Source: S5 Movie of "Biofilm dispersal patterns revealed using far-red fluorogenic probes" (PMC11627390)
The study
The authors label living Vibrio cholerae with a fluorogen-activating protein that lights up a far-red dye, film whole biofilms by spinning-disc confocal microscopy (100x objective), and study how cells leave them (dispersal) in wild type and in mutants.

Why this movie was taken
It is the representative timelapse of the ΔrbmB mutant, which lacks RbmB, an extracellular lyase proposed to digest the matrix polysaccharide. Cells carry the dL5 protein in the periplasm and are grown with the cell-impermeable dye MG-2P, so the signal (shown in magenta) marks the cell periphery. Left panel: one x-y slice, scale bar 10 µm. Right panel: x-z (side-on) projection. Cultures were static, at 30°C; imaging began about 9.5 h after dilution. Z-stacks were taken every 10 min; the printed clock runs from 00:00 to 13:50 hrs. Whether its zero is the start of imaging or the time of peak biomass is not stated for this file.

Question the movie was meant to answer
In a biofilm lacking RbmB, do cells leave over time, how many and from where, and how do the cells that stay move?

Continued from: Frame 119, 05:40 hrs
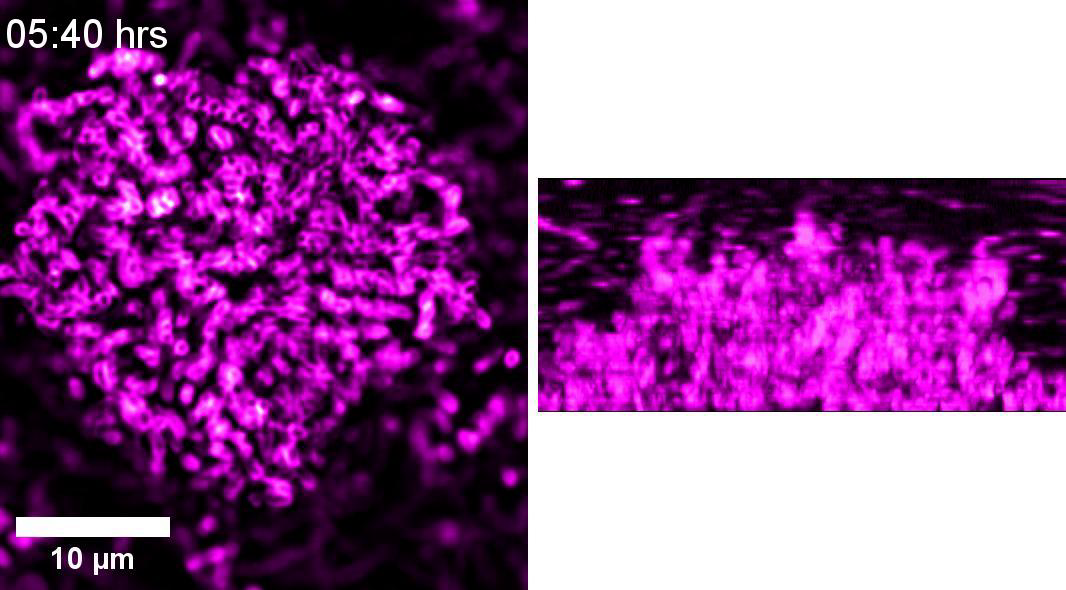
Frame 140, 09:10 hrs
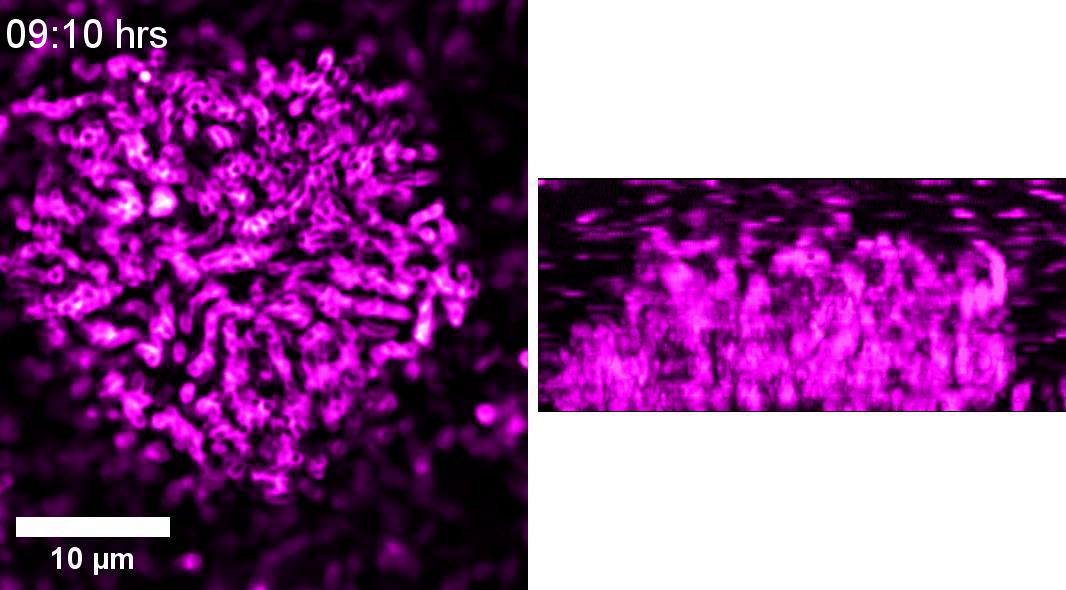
This replay shows the biofilm settling into its caged state. Most rearrangement comes early, and most survivors then stay put. At the rim, the rods that walled off the small edge gap leave or swing inward by about 06:30, opening that gap to the fluid, and loose cells beyond the lower flank have scattered by 06:50. In the core, rods lying in files below the central gap become clear between 06:50 and 07:20, then stay recognisable.

Side view shows the mound keeping its height, while cells at its base beside the steeper flank thin out. A flat rod and its parallel neighbours at the rim barely move for the whole interval, even though cells around them turn over. Uncut VPS may hold such clusters locally, though surviving adhesins or starvation could also quiet them: the few cells left in the study's wild-type biofilm are just as still.

Two isolated cells outside the mound also keep their places, so being held does not require close neighbours. One is bright, from 06:20 onward. The other is the remnant of the straggler at the former ring's place, which dims but never shifts, as if it were losing signal or slipping out of focus while still attached.

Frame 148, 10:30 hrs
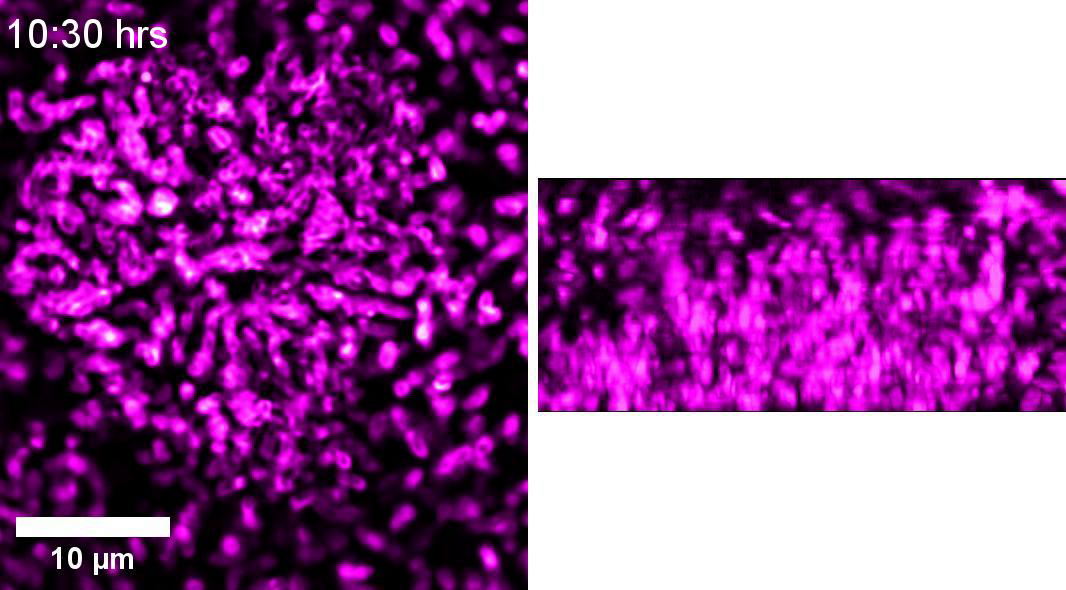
This replay shows the biofilm's fluid surroundings changing in steps while its core stays caged. The swimmer-like streaks have mostly gone by 09:20, before the crowd fills in by 09:40, so the motile cells did not simply slow down where they were. In between, a slanting strand hangs over the shelf. The study's wild-type biofilm repeats this sequence, with nearly empty fluid at 09:30 and a slow crowd at 09:40, so a culture-wide loss of swimming, with cells drifting or settling in, is likelier than anything special to uncut VPS. By 09:50 to 10:00 the newcomers here form curved chains around an open space, and by 10:30 they are scattered again. Shared remnants of matrix could link them loosely, as could chance alignment of drifting cells; their origin remains unseen.

The hooked file of rods below the rim rod breaks up between 09:20 and 09:50, as the crowd arrives, so fluid movement may have pulled away weakly held edge cells. The parallel rods beside the rim rod and the basal shelf stay, so uncut VPS or surviving adhesins probably still anchor them. The rim rod itself looks two-lobed by 09:50, although division remains unproven.

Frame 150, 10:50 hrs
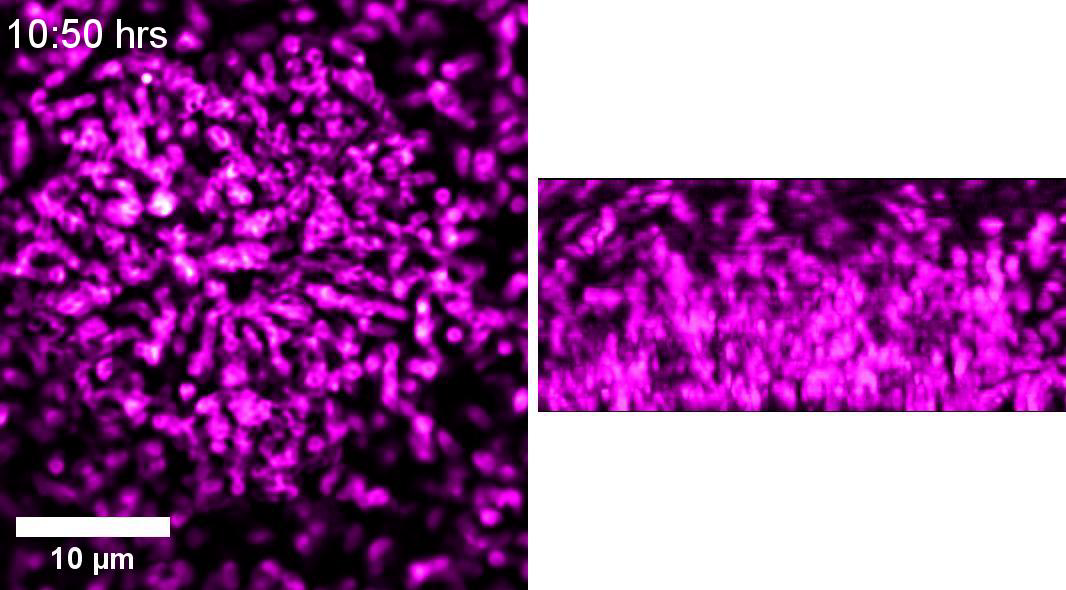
This replay of 10:30 to 10:50 shows the crowd around the biofilm turning over while the mound itself stays caged. At 10:40 the fluid above the thinned flank is nearly clear, leaving an empty patch up to about 9 µm across; by 10:50 slanted cells have refilled it. The steep wall of the mound beside that patch changes no more than in other 10-minute steps. Some cells on the low shelf below it rearrange, and the tall column on the opposite flank looks broken into shorter upright pieces at 10:50. Both places change repeatedly from stack to stack, so this is continuing jostling of weakly held edge cells rather than a burst of release. Drifting fluid probably moves the newcomers; bending out of the thin side-view slice could also interrupt the column, and cells remain where it stood.

The two-lobed rim rod, the upright ring-shaped cell near the bright pair and most of the fan below the central gap stay in place, so uncut VPS or surviving adhesins probably still anchor the interior.

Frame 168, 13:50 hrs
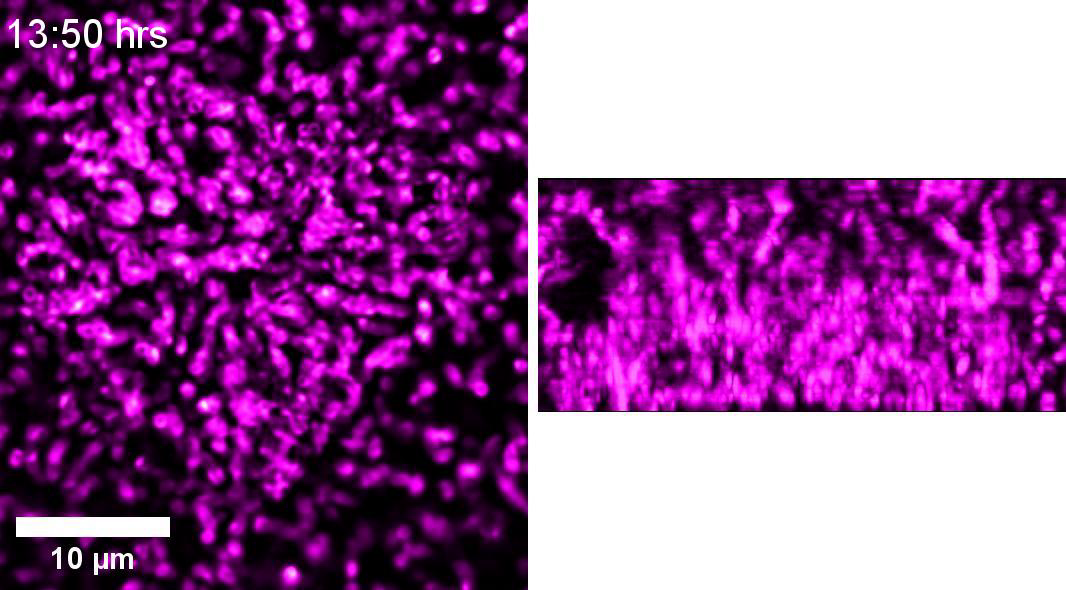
The biofilm ends this replay as a thinned but still caged core, inside a crowd that never settles. The two-lobed rim rod, its flat neighbours and the bright interior pair hold position for all three hours, and the core's pattern barely changes from hour to hour, while a rod lying just below the rim rod is gone by 11:20 and loose cells there keep changing. Uncut VPS or surviving adhesins probably anchor the core, though inactivity would also help keep it still. The interior pair dims late, most clearly at 13:50. Both bodies were already broad and each is probably a tight clump of cells, so their width does not show swelling. On the opposite flank the tall column stands whole again from 11:00, so that group has not been lost.

From 13:20, chains of cells stand above the mound in side view, and by 13:50 cells ring an empty pocket, about 4 by 7 µm, over the thinned flank. Similar or larger clear patches come and go there after the crowd arrives, so chance spacing in a moving crowd is the simplest explanation. Cell-free matrix might also exclude cells, but one stack cannot show it. The pocket lies outside the mound, so it is not core hollowing.

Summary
*Vibrio cholerae* cells build a biofilm by binding one another and the surface with adhesins and VPS. Dispersal is thought to require both lower matrix production and loosening of existing links; this mutant lacks the VPS lyase RbmB. From 00:00 to about 01:20 the biofilm is still growing, its footprint expanding by about 11%. From about 01:30 seams widen between interior cells, and from about 02:00 the rim and upper flanks retreat; interior opening stops near 03:50, and the edge keeps losing cells until about 06:00. From then to 09:10 the mound hardly shrinks: files of rods and several individual cells keep their places, while others pivot. Uncut VPS may cage them, with surviving adhesins or starvation-induced inactivity. Between 09:20 and 09:40 swimmers vanish and a loose, shifting crowd fills the surrounding fluid without matching loss from the mound, so it probably came from the culture around it. By 13:50 a thinned core remains within that crowd, without a hollow centre. The later 00:00 is an exact replay, not regrowth.

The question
Cells do leave without RbmB, from the rim and upper flanks and by thinning of the interior (01:30–06:00). In the slice about two-thirds of the peak cell area remains at 09:00. In the study's wild-type movie about two-fifths remains at that clock time. Each is one colony, and area is not a cell count: 10-min stacks do not track departures, and after 09:40 incoming cells mask losses. The difference agrees with earlier work, in which about 70% of ΔrbmB biomass stayed at 16 h, excess VPS remained, and restoring *rbmB* only partly rescued dispersal [PMC7768729]. The cells that stay move less and less, keeping their neighbours for hours while some turn in place; edge cells rearrange more. This stillness is not special to the mutant, because the few cells left in wild type become just as fixed. What marks the mutant is how many cells stay, not how still they are.

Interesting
First, swimmer-like streaks mostly vanish by 09:20, before slower cells crowd in by 09:40. Wild type does the same at 09:40, and the ΔcheY and ΔlapG movies switch at about 09:20 and 10:40, so the culture probably stops swimming whatever happens to VPS. Nutrient depletion can make these bacteria shed flagella [PMC6424402], but the cause is not seen here. Fast two-dimensional tracking with a flagellar stain and an oxygen sensor would test it.

Second, hollow outlines become filled, shorter-looking cells, mostly between 02:00 and 06:00, and the stained area inside keeps shrinking late although cells do not move. Starvation could shrink them, but tilt, dimming and blur leave me only moderately confident. Three-dimensional segmentation with a cytoplasmic marker and a viability dye, with and without fresh nutrients, would test this.

Third, an isolated cell beyond the rim keeps one place from 03:30 to at least 09:10 while fading, where an upright cell had stood since 00:20. If they are the same cell, it tipped over and stayed anchored outside the mound for nine hours. Confidence is moderate, because it is lost for one stack at 03:20. Faster imaging with VPS and adhesin stains would show what holds it.

